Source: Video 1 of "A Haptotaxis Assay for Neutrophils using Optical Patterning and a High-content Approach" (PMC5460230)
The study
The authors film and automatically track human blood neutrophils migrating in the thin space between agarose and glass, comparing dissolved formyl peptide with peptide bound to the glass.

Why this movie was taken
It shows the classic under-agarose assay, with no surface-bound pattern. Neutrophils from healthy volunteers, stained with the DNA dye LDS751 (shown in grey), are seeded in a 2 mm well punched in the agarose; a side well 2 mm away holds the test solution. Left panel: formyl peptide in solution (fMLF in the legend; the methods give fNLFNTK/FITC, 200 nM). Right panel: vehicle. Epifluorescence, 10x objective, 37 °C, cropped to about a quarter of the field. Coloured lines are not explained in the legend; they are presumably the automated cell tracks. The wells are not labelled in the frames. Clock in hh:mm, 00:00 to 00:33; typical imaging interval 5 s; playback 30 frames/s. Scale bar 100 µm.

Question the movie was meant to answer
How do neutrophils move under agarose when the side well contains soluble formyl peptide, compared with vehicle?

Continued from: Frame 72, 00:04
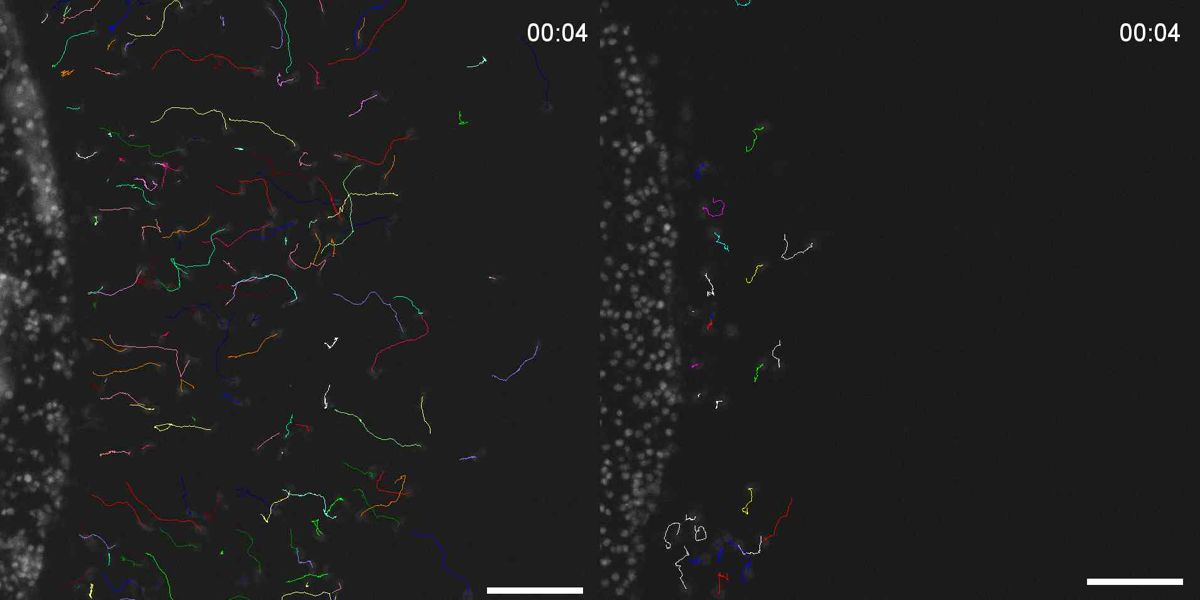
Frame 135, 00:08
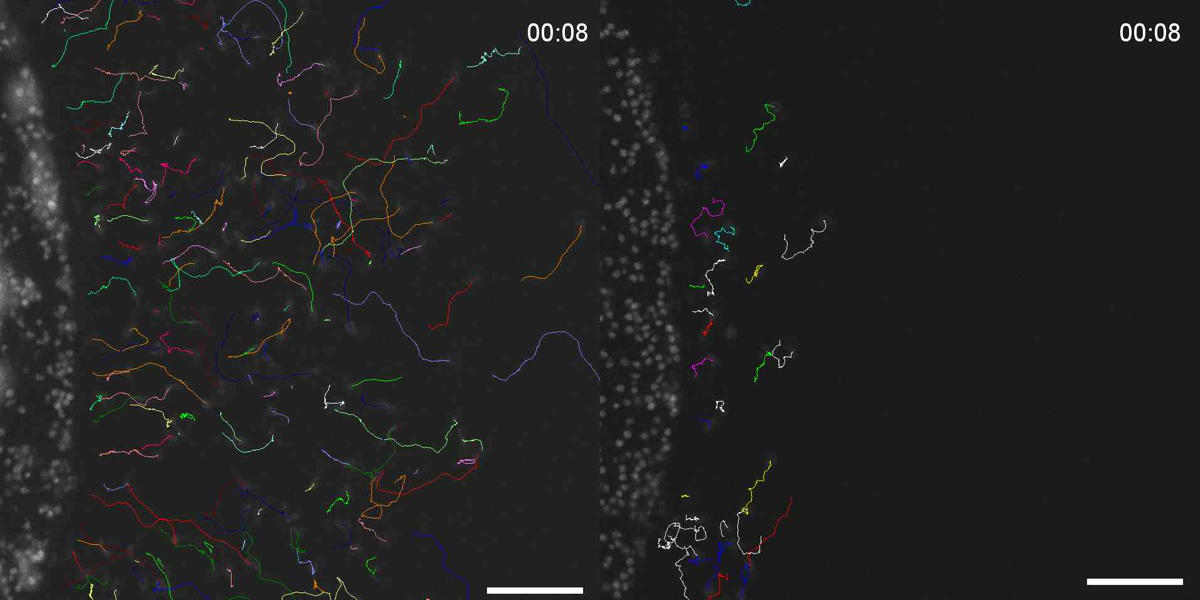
Neutrophils in the peptide assay are now extending their front toward the presumed source, which strengthens the case for guidance. One leading cell dips and recovers as it travels outward, and with another it reaches the edge of the filmed area, about 550 µm from the well. A third covers roughly 110 µm in four minutes, and a mid-field cell runs a similar distance obliquely outward. Curved paths that resume an outward course suggest that FPR1 repeatedly biases the front; in other work, polarised neutrophils often turn by steering their existing front (PMC8595366). Persistence still contributes.

Behind them some mid-field cells curl back toward the well or loop, yet about four in five one-minute moves across the field remain outward, as before. Crowding, collisions or a flatter local gradient could cause the detours. In other work, stimulated neutrophils also release LTB4, which forms a secondary gradient (PMC8262914), but nothing here tests that.

Vehicle neutrophils now drift weakly outward, with nearly two thirds of their slower moves going that way, as expected for cells spreading from a crowded well. One lower cell travels about 35 µm obliquely outward and the outermost creeps further out, yet none ventures beyond about 160 µm.

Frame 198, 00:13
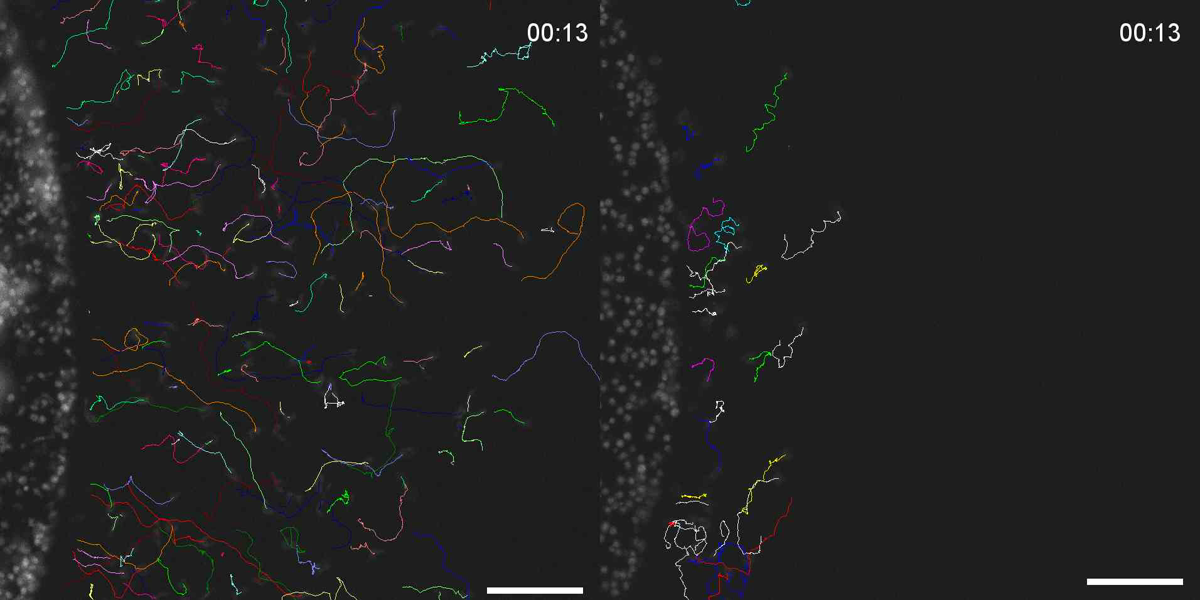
Neutrophils exposed to peptide keep moving fast and mostly outward, although single cells wander. About four in five one-minute moves still go away from the well, and the number of tracked cells more than 300 µm out rises from about 20 to about 30, so the population is advancing. The outermost cell still in view runs outward, then swings back and closes a loop. Nearby, one cell extends its path about 95 µm mainly outward, another makes roughly 60 µm obliquely outward, and a third goes outward before turning along the well's edge. Cells just outside the well also loop, although several mid-field paths lengthen outward.

Loops at both ends of the field argue against crowding as the only cause. FPR1 may be driving strong Rac-based protrusion while a shallow gradient only statistically favours the outward side of the front, so individual paths stray while the average holds. Tracks that vanish whole are probably lost detections.

Vehicle neutrophils mostly retrace small territories. One upper cell travels about 35 µm, mainly along the edge, and the outermost creeps to about 175 µm from the well. Their moves lean only slightly outward and are about half as fast.

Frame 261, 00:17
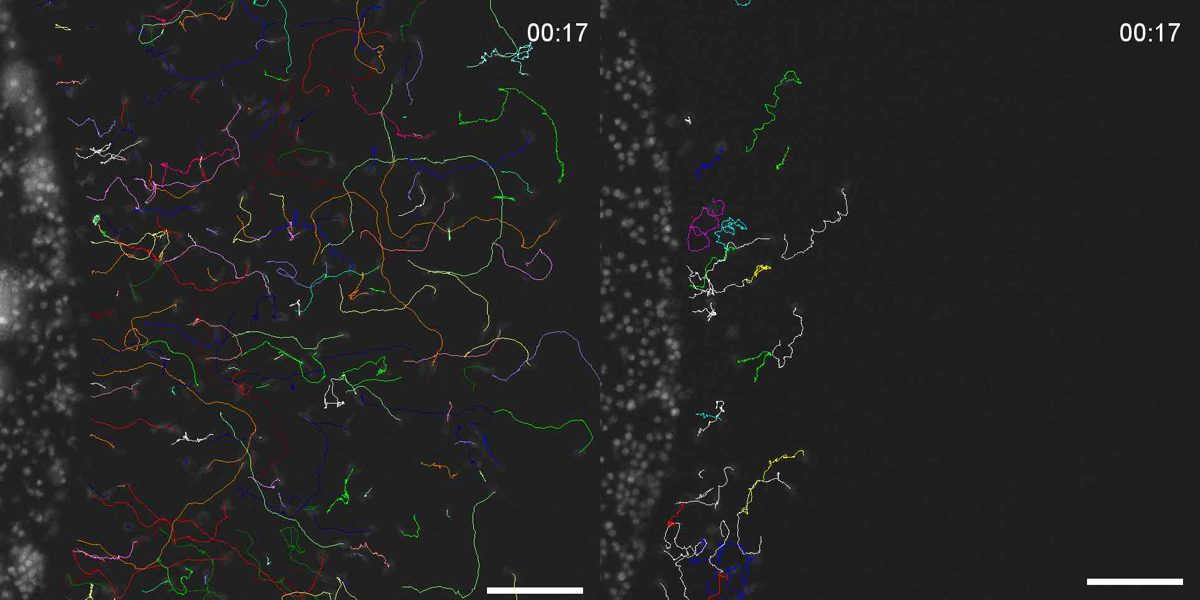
Peptide-exposed neutrophils still advance in runs broken by turns, with about three quarters of their moves going outward. The outermost cell that had closed a loop resumes heading outward and reaches the edge of the filmed area before its track ends, so its loop was a detour rather than lost guidance. Another cell runs about 70 µm outward before curving along the well's edge; two more travel 60–100 µm mainly along the edge, and one goes outward and then hooks back. Because the straightest outward runners leave the field, the remaining paths probably overstate wandering. Nearer the well, some cells lengthen outward courses while neighbours loop. This fits strong Rac-driven motility with FPR1 tilting, rather than dictating, the direction of each front, and cells further out keep accumulating.

Vehicle neutrophils stay slower and local, with only a slight outward lean. Two advance about 30–45 µm, at least partly outward, while the outermost turns along the edge, still only about 180 µm out. Basal polarity therefore permits excursions, but few sustained ones.

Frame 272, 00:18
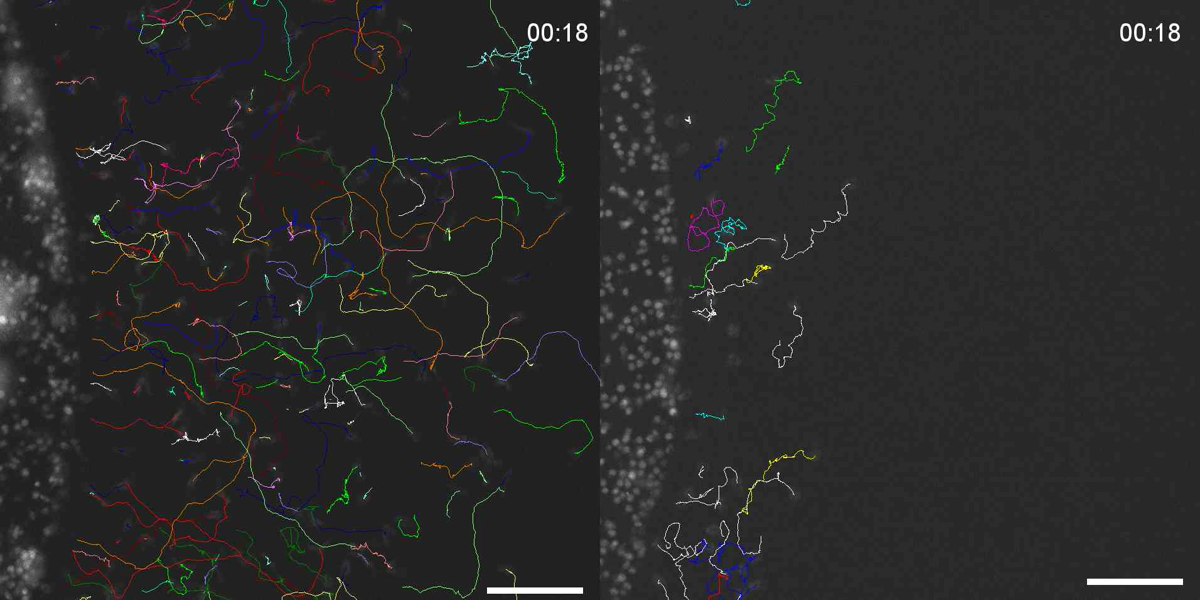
Peptide-exposed neutrophils keep making short, fast runs, and about four in five of the cells that clearly move in these 44 s or so head outward. One in the outer field extends its path by about 25 µm away from the well. A cell just outside the well breaks out of a small tangle of turns and runs a similar distance outward. That switch from local turning to a straight run is what a front winning out over its rivals would look like, but for any single cell neither FPR1 bias nor chance can be singled out. The agreement across dozens of cells is what points to guidance.

Vehicle neutrophils remain slower, typically shifting about 3 µm. The lower excursion I noted before continues by about 14 µm outward, and the outermost cell creeps several micrometres, mainly along the edge, while most looping cells barely extend their paths. Several whole tracks disappear abruptly in both assays. With vehicle, faint nuclei persist where one was lost, so these are probably tracking losses, not cells leaving.

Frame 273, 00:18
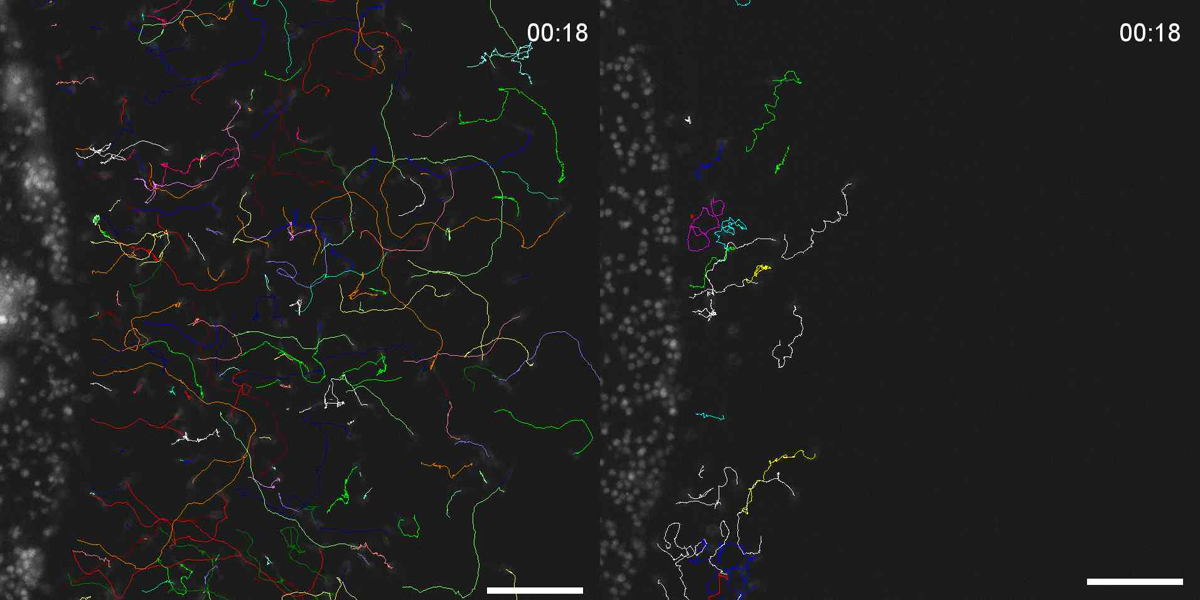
The neutrophils did little that can be resolved over this very short interval. In the peptide assay, the cells keep their established courses, with path gains of only a few micrometres at most and no new common heading. For cells that cover roughly 20 µm in a minute, that is what a few seconds should yield, so it does not imply that FPR1-driven motility has stalled or desensitised. The few track fragments that differ lie on faint nuclei and are probably detection changes.

The vehicle neutrophils also hold their positions: the outermost cell adds about a micrometre, within tracking error, and the looping cells near the well do not expand their territories. Their nuclei and the whole field darken together while the well nuclei stay in place, so this is an image-intensity change rather than dye loss or a cell response. The contrast between wide dispersal with peptide and local wandering without it is unchanged.

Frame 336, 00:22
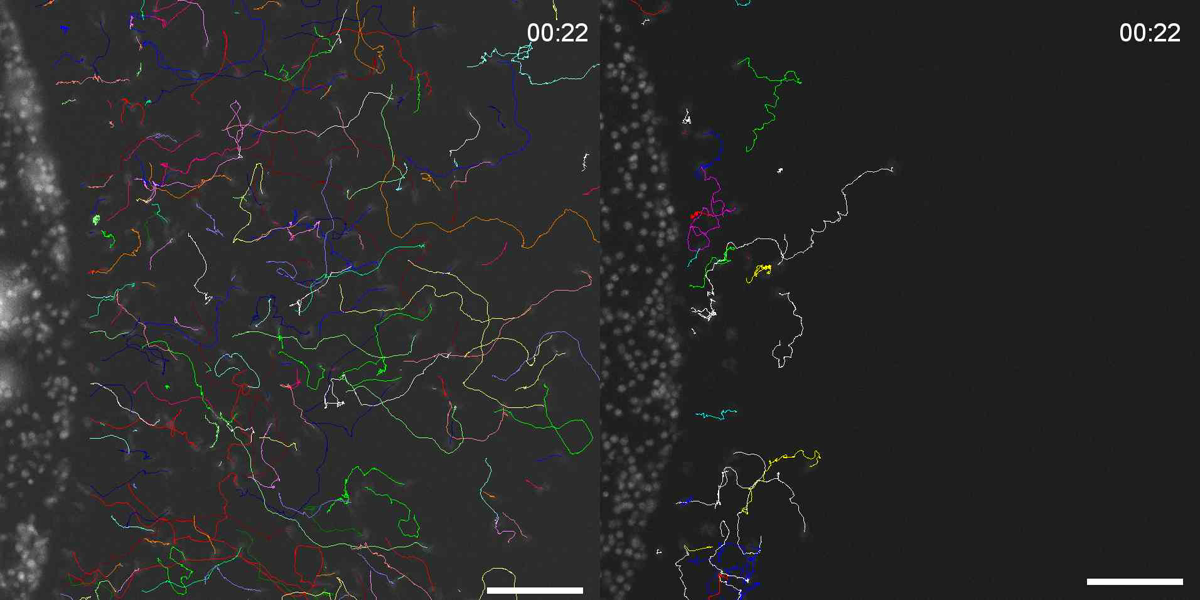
Peptide-exposed neutrophils continue to alternate between bouts of turning and sustained runs, and about four in five moves remain outward. One outer cell that had long been tangled in small turns breaks out and runs about 70 µm to the edge of the filmed area. Another gains roughly 100 µm mostly outward, much of it early, and a third also reaches the edge. This fits one Rac-driven front finally outcompeting its rivals, with FPR1 probably biasing which front wins. The bias is statistical, not strict: a nearby cell curls back and crosses its own path, and one cell just outside the well stays in its tight tangle. Large path changes near the well are mainly tracks dropping out.

The vehicle neutrophils also turn and pause, so stop-and-go movement does not require peptide, and their headings are about evenly split between outward and inward. Their outermost cell advances about 45 µm, to roughly 225 µm from the well. Another turns about 40 µm partly back toward the well, while the lower outward explorer nearly stalls. Basal polarity can therefore support a sustained excursion, but at roughly 12 µm/min and in few cells.

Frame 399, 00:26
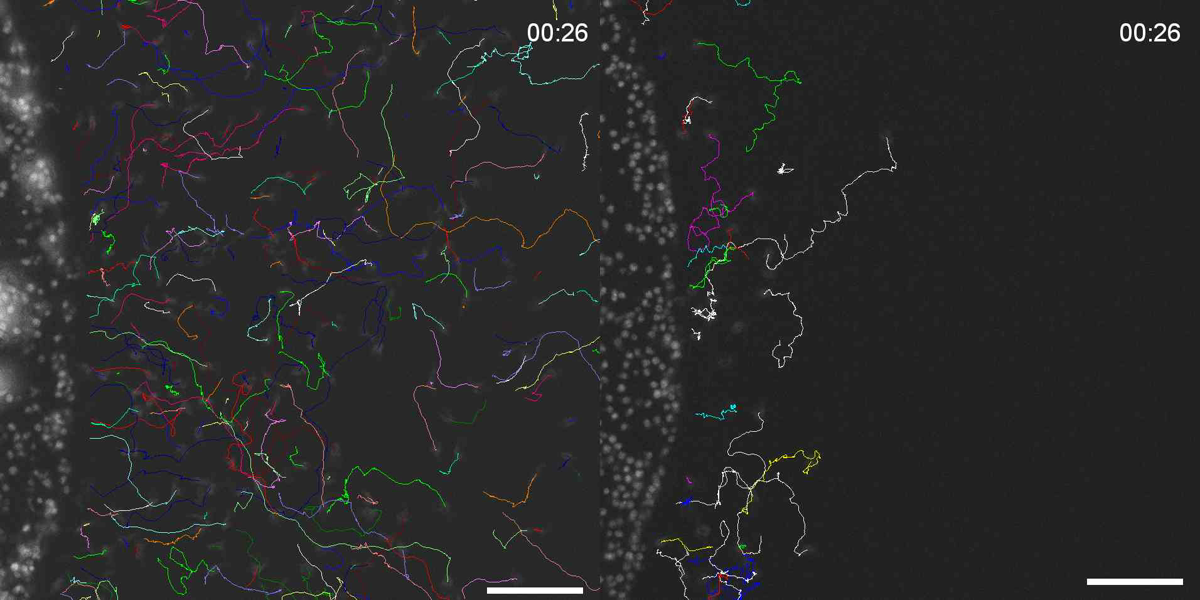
Peptide-exposed neutrophils still move fast and still favour the outward direction, in about four of every five moves, even though some runs follow the well's edge. One outer cell travels roughly 90 µm outward. A second first runs along the edge, then bends outward, covering about 90 µm in some three minutes. A third advances about 75 µm almost entirely along the edge. A bend outward could be FPR1 favouring the up-gradient side of the front; for one cell a random turn would look the same, but such recoveries must be common for the bias to hold this long. Many long outer tracks vanish while faint nuclei still populate the area, so the sparser paths reflect lost tracking rather than cells leaving or slowing.

Vehicle neutrophils also make directed-looking runs, without agreeing on direction. The outermost abandons its outward course, turning sharply to run about 30 µm along the edge. An upper cell heads some 50 µm back toward the well, while a lower one moves about 50 µm obliquely outward. At roughly 8–12 µm/min, this fits persistent, nearly unbiased basal migration, slower than with peptide.

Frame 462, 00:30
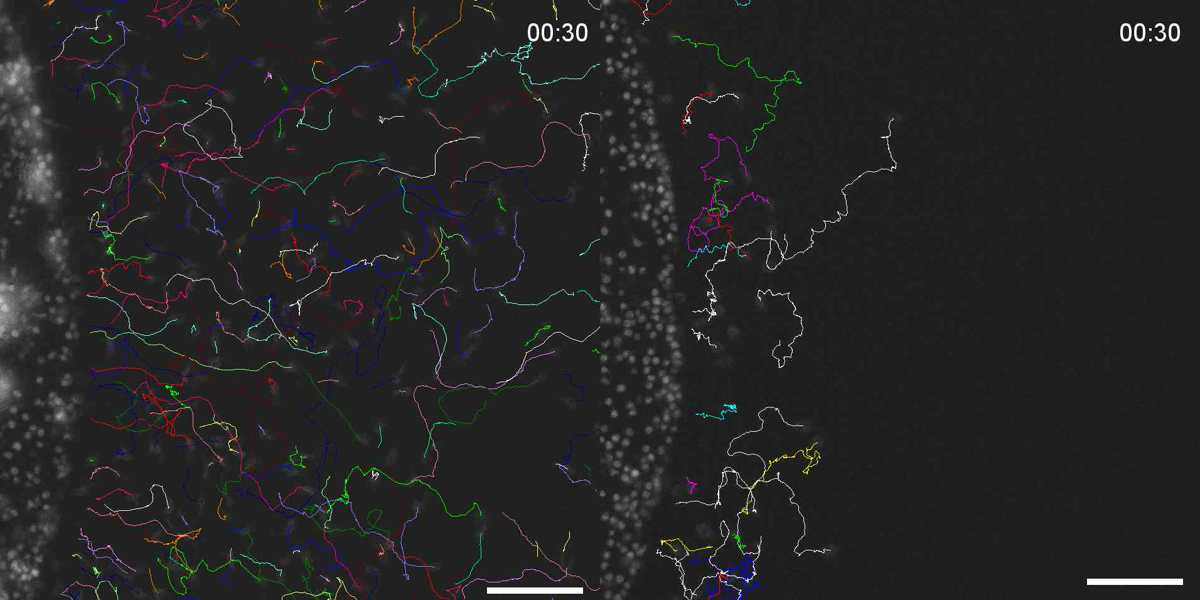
Peptide-exposed neutrophils still move faster than vehicle cells, and their outward bias persists but is at its weakest so far, about seven moves in ten. From just outside the well, one travels roughly 90 µm obliquely outward in under four minutes, and an outer cell runs about 100 µm almost straight out. A slower near-well cell leaves its tangled path and runs about 35 µm outward, mostly in the later part, as if one Rac-driven front had finally won. Another outer cell turns along the well's edge, then outward again, while a cell nearer the well swings through most of a loop. A flattening gradient or a chance dip could explain the weaker bias. Many other path changes reflect tracks dropping out or starting anew.

Vehicle neutrophils remain active too and lean outward almost as often, though at about half the speed. Three make modest outward moves of about 25–40 µm and an upper cell runs nearly 60 µm obliquely outward, while the upper explorer returns another 30 µm toward the well. The outermost cell creeps about 20 µm along the edge, still about 230 µm out. Outward lean at this stage is therefore weak evidence for peptide guidance by itself, since spreading from a crowded well can produce it.

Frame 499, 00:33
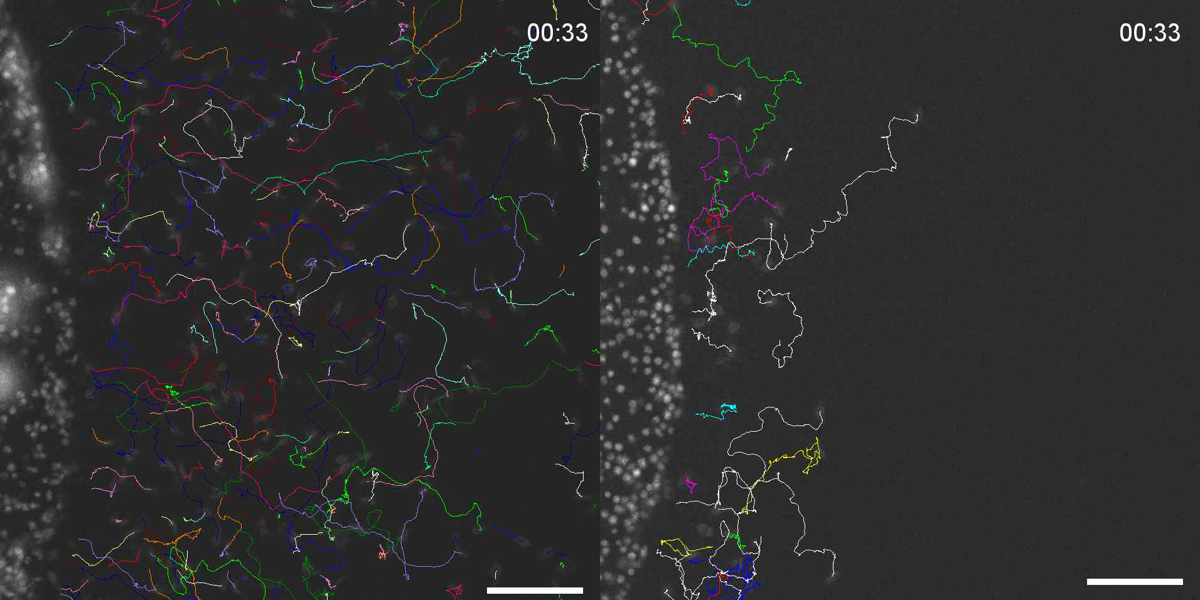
By the end of the recording, peptide-exposed neutrophils remain motile and fill the gap out to the edge of the filmed area, still moving outward more often than not, in nearly four of every five moves. The field has filled as they advance: roughly 50 tracked cells now lie more than 300 µm from the well, against about a dozen two minutes into the recording. Individual paths still stray. One mid-field cell that had been travelling outward turns and runs along the well's edge, covering about 25–30 µm in the later part of this interval, and neighbouring paths bend in both directions. The front can therefore still be redirected after half an hour, giving no sign of arrested motility from FPR1 desensitisation. Several of the longest tracks vanish abruptly through lost detection, so apparent shortening is not slowing.

Among vehicle cells, the outermost resumes its outward course, gaining about 25 µm to reach roughly 250 µm from the well. A lower cell advances about 20 µm outward, while another and the upper explorer each move about 25 µm along the edge. The few that move far in this interval mostly go outward, but slowly and without filling the gap. Peptide's effects are thus greater speed, wider dispersal and an outward bias present from the start; a uniform-peptide control would still be needed to measure how much is true chemotaxis.

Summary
Neutrophils detect formyl peptide mainly through FPR1. From other work, its Gi signalling drives a Rac-built actin front and a myosin-contracted rear, letting confined cells crawl. Only nuclei show here, so this machinery is inferred. At 00:00, peptide-exposed cells already lay up to about 400 µm from the loading well, vehicle cells within about 130 µm. From the first minute, about four in five moves of peptide-exposed cells went away from the well, at a typical 13–14 µm/min and up to about 25 µm/min or more; by 00:04 several had run 70–95 µm. By 00:08 leaders reached the edge of the filmed area, about 550 µm out. Loops, returns and runs along the well's edge were common in single cells, but the average outward bias held, weakening only modestly late on, and cells beyond 300 µm rose from about a dozen to about 50. Vehicle cells moved at about half the speed, mostly in small loops near the well, with no outward bias at first and a weak one later. A few made longer runs, the farthest reaching about 250 µm by 00:33. Lost tracks on faint nuclei shorten many peptide paths.

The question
Largely answered. Given soluble peptide, neutrophils leave the well in greater numbers, move about twice as fast, and move preferentially outward, toward the presumed source. The 00:00 frame shows the difference in emigration, although loading or start time could contribute. The first two minutes best show the direction: nearly all well-displaced peptide cells went outward, whereas vehicle cells beside a similar crowded well showed no preference. Spreading from the well is unlikely to explain this alone, because the bias persists more than 200 µm out, and peptide cells heading back toward the well tended to be heading outward again about three minutes later, which vehicle cells did not. That is what chemotaxis would do, and other under-agarose work finds more neutrophils migrating toward fMLP than toward buffer (PMC5361430). Two cautions remain: in the last minutes vehicle cells also leaned outward, and the gradient is not seen, uniform peptide was not tested, and only one well edge per condition is shown. Raised motility is clear; guidance is well supported but loose in any single cell.

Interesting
First, the outward bias is present almost at once and changes little, with a modest decline late in the recording. The gradient may flatten, receptors may desensitise, or neighbours may release LTB4, which in other work forms a secondary gradient (PMC8262914). Confidence is high for the early bias, low for the decline, since departing cells and lost tracks could mimic it. Score directionality over time while imaging a fluorescent tracer, with uniform peptide and an LTB4-receptor blocker.

Second, some cells leave tight tangles for straight runs, clearest with peptide around 00:18–00:22. Competing fronts may resolve into one. Confidence is moderate for the switching, low for the mechanism. Image actin or Rac reporters in neutrophil-like HL-60 cells, with and without Rac or myosin inhibition.

Third, vehicle cells all move a little, but a few make sustained excursions while neighbours loop. They may be a primed subset, or respond to trace attractants or self-made signals. Confidence is moderate that they differ, low on why; chance could suffice. Stain tracked cells for CD62L and CD11b, and repeat with an FPR1 antagonist or pertussis toxin.

